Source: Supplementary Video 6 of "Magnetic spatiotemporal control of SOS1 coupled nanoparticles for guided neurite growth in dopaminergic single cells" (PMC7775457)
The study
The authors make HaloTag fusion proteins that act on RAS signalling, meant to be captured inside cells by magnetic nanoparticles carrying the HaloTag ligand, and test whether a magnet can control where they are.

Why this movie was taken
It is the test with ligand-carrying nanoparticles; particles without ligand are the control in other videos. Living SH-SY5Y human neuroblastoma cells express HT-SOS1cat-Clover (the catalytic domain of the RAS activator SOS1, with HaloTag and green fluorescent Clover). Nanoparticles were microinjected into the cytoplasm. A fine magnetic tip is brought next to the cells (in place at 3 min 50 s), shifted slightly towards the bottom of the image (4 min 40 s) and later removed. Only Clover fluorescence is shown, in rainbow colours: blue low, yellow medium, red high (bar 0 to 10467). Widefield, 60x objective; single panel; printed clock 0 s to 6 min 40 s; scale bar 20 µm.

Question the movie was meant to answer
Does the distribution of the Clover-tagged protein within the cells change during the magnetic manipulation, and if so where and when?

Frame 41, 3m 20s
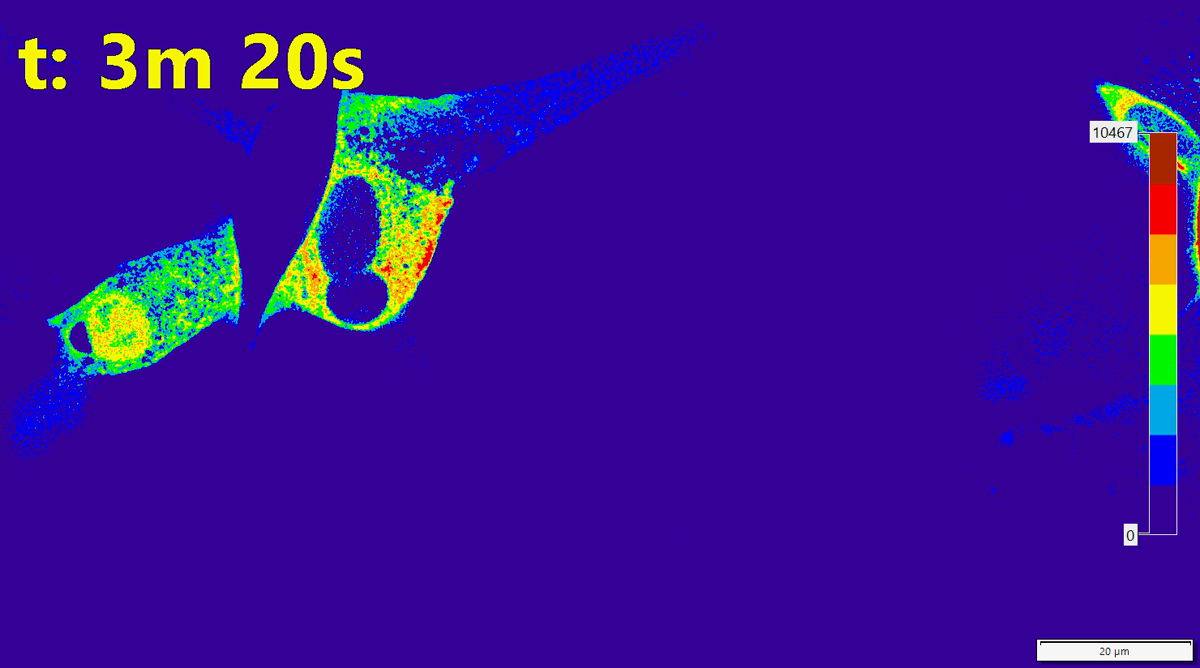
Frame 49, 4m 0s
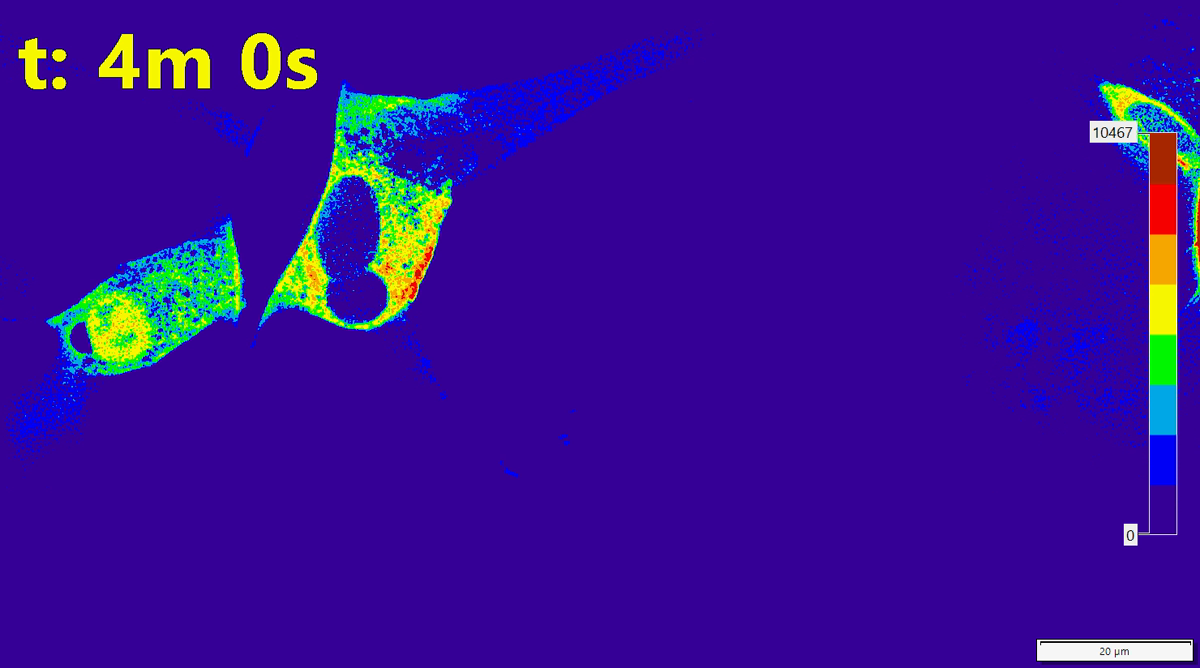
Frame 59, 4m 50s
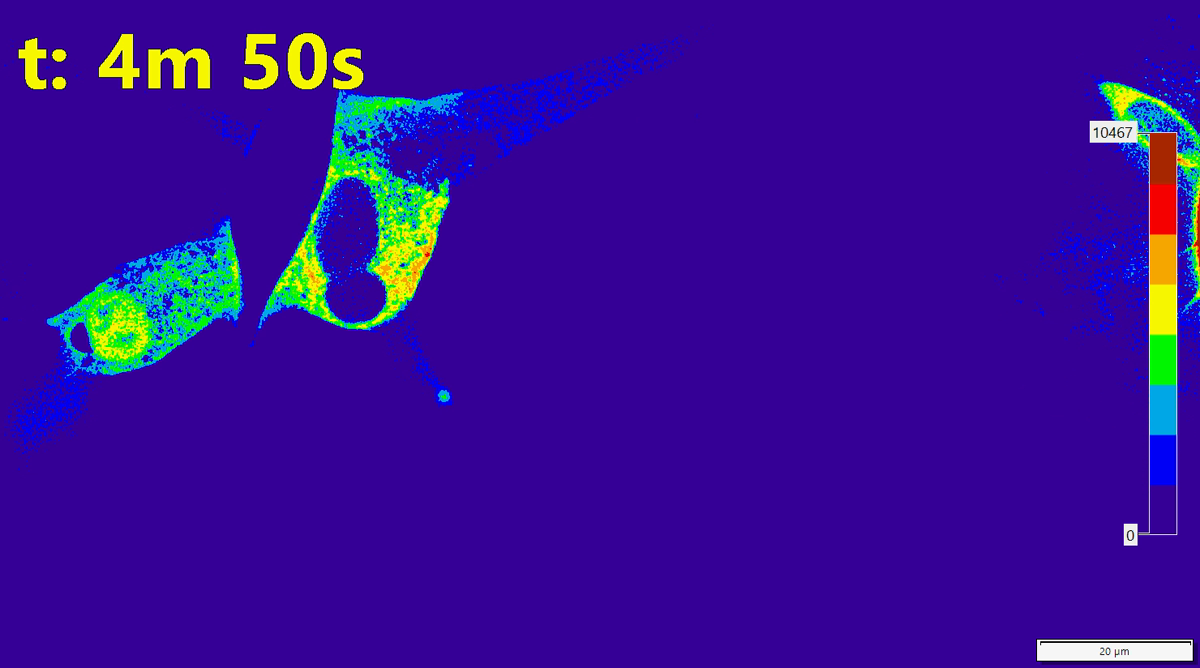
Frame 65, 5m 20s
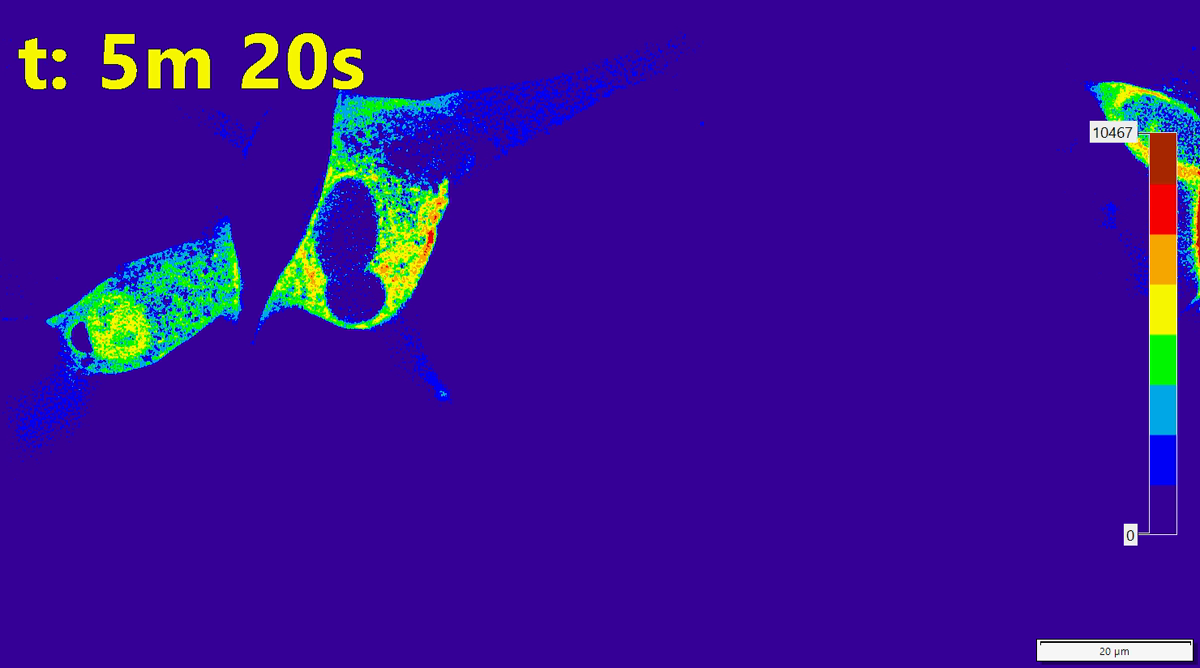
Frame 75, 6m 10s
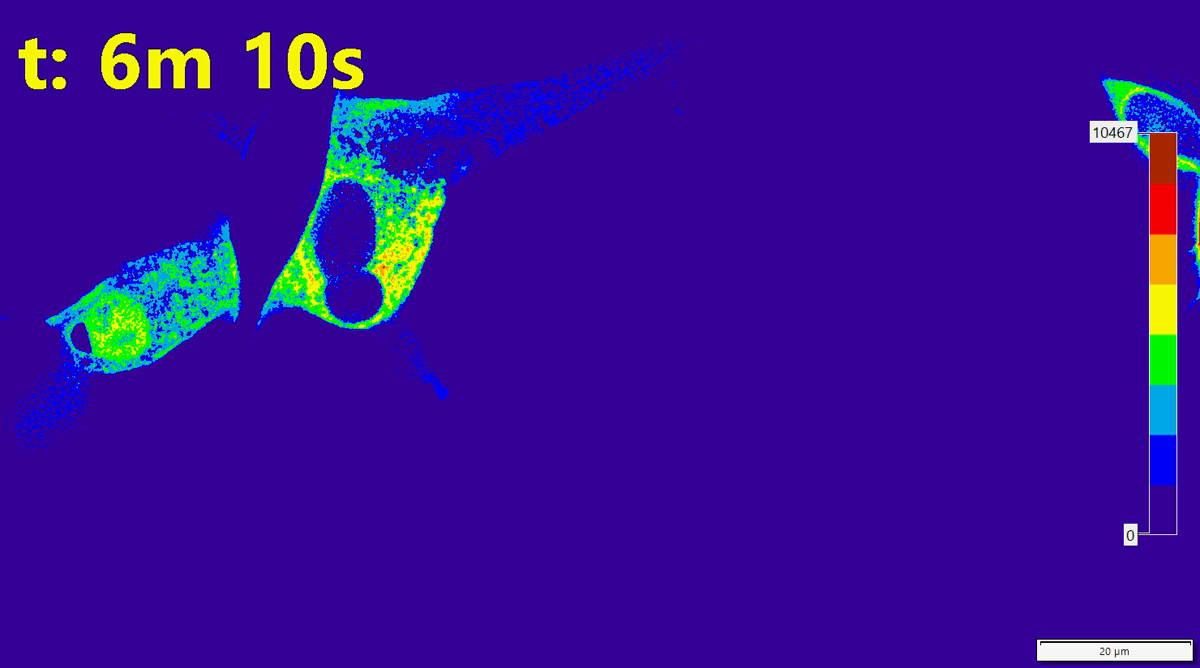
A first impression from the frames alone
A closed process tip acts as a trap that concentrates magnet-pulled SOS1cat into one compact spot. Seen: a faint spot at the process end becomes compact by 4m20s, peaks at 4m40s, stays in place and then weakens, while the cell body remains mostly cytoplasmic. The notes report particles piling up there with the same time course. The neck stays dim while the end brightens, so this is local concentration rather than even filling. Inference: narrow geometry turns a weak bulk shift into a strong point source, which could give a micrometre-scale SOS1/RAS site. The spot is the sharpest redistribution in the movie and lies away from the main flank. Local swelling of the end is not excluded, because there is no volume marker.

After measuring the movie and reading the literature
Magnet piles tagged SOS1 at a process tip
In the one process that showed it, the tagged signalling protein and the magnetic particles gathered together in a spot about 1.5 µm wide at the process's visible end while the magnet was near, and partly spread back afterwards, a result the authors themselves describe and plot.

No volume marker, RAS reporter or second ligand recording exists, so the trap mechanism and a signalling site are untested. What follows rests on one event: one process, one cell, one recording.

The bright point at the end of the thin process is genuine. In the un-coloured Clover movie it is flat until about 3m20s, rises steeply as the magnet arrives, reaches about twenty times baseline at 4m40s to 4m50s, then falls by about two thirds. It is about 1.5 µm wide. Each time point is stored twice, so there are about 41 independent images.

The particles do the same (r=0.987), and their frame-to-frame changes match with no lag. Dye leaking between channels cannot explain it: a bright particle streak with no Clover reads almost nothing. Clover rises per particle by about the same amount at the spot and along the cell flank. The simplest reading is that particles carry captured SOS1cat down the process and the field holds them against its visible end.

The first reader's account needs narrowing. The neck does not stay dim: it brightens about three-fold, and total Clover in the process rises more than four-fold. The end is not a lasting trap: when the magnet moves, the spot weakens and the shaft gains. 'Closed' is not shown, because a faint extension continues beyond the spot.

Some measurements go against simple cargo delivery. A second filament in the same recording gains far less Clover per particle, 0.12 against about 0.5. After release, Clover in the spot fades somewhat faster than particles even after bleach correction. In the ligand-free recording, one particle bulb at a process end carries faint but real Clover, about 20-28 at peak over 1-2, where Clover-negative bright places read 0-3. A small volume or non-specific contribution therefore remains possible. Per particle it is several-fold weaker than with ligand, though the display scales cannot be matched.

The main result is not new. The abstract announces accumulation at the neurite tip, the Results name this small neurite at 4m40s, Fig. 4 shows it, and Fig. 5A,C box and plot it. Fig. 1A draws the idea. The Discussion ascribes slow escape to the dense neurite cytoskeleton. Supplementary Fig. 2 enlarges a different neurite and not the control bulb. An earlier paper from the group shows particles pulled into human neuron fibres, and another shows reversible accumulation near a magnetic tip. The observation is confirmed, and it is the authors' own published result.

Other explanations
Local swelling, or cytosol carried into the end: 25% as a minor contribution, 8% as the main cause. For: the 1 ligand-free bulb holds faint real Clover (peak about 20-28 over 1-2), and Clover leaves the spot somewhat faster than particles. Against: Clover per particle signal is about 0.42 with ligand and at most about 0.1 without; the two recordings' display gains are not cross-calibrated and control red clips, so approximate. The decisive test, a volume marker, was not made.
Dye bleed-through: below 2%, excluded by the Clover-negative streak and by control places bright in red with G 0-3.
Focus or movement of the process: 5%. The spot shifts by about 0.9 µm and the shaft sharpens in both channels; widefield cannot fully exclude a small effect.
Display or bleaching artefact: excluded; raw green agrees and bleaching acts in the opposite direction.

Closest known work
PMC7775457 (source, opened): the same event, plotted in Fig. 5C; it does not state a geometric trap.
PMC6787644 (same group, 2019, passages opened): microinjected particles pulled into fibres of induced human neurons within 50 s; no captured protein in that live test.
PMC8471295 (passages opened): microinjected particles gather near a magnetic tip and relax over minutes (2.2 and 3.1 min for magnetoferritin; slower and incomplete for synomag); no SOS1, not at a process tip.
PMC7555211, PMC9653228: title and abstract opening only; force-based guidance.
Left as new: only small details (spot-to-shaft transfer, equal Clover per particle at spot and flank, faint Clover at 1 ligand-free bulb).

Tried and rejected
Magnet tracking failed (locked onto the scale bar), so magnet position is by eye from a check. Cell-body percentiles in a check mixed nucleus and cytoplasm; masked medians in a check replace them. Absolute comparison of the two recordings rejected: gains unknown, control red clips. The bleach reference is the neighbouring cell, whose own focus may change. The second-filament slope is rough: weak signal, moving target. Videos 2 and 4 not opened (limit of five).

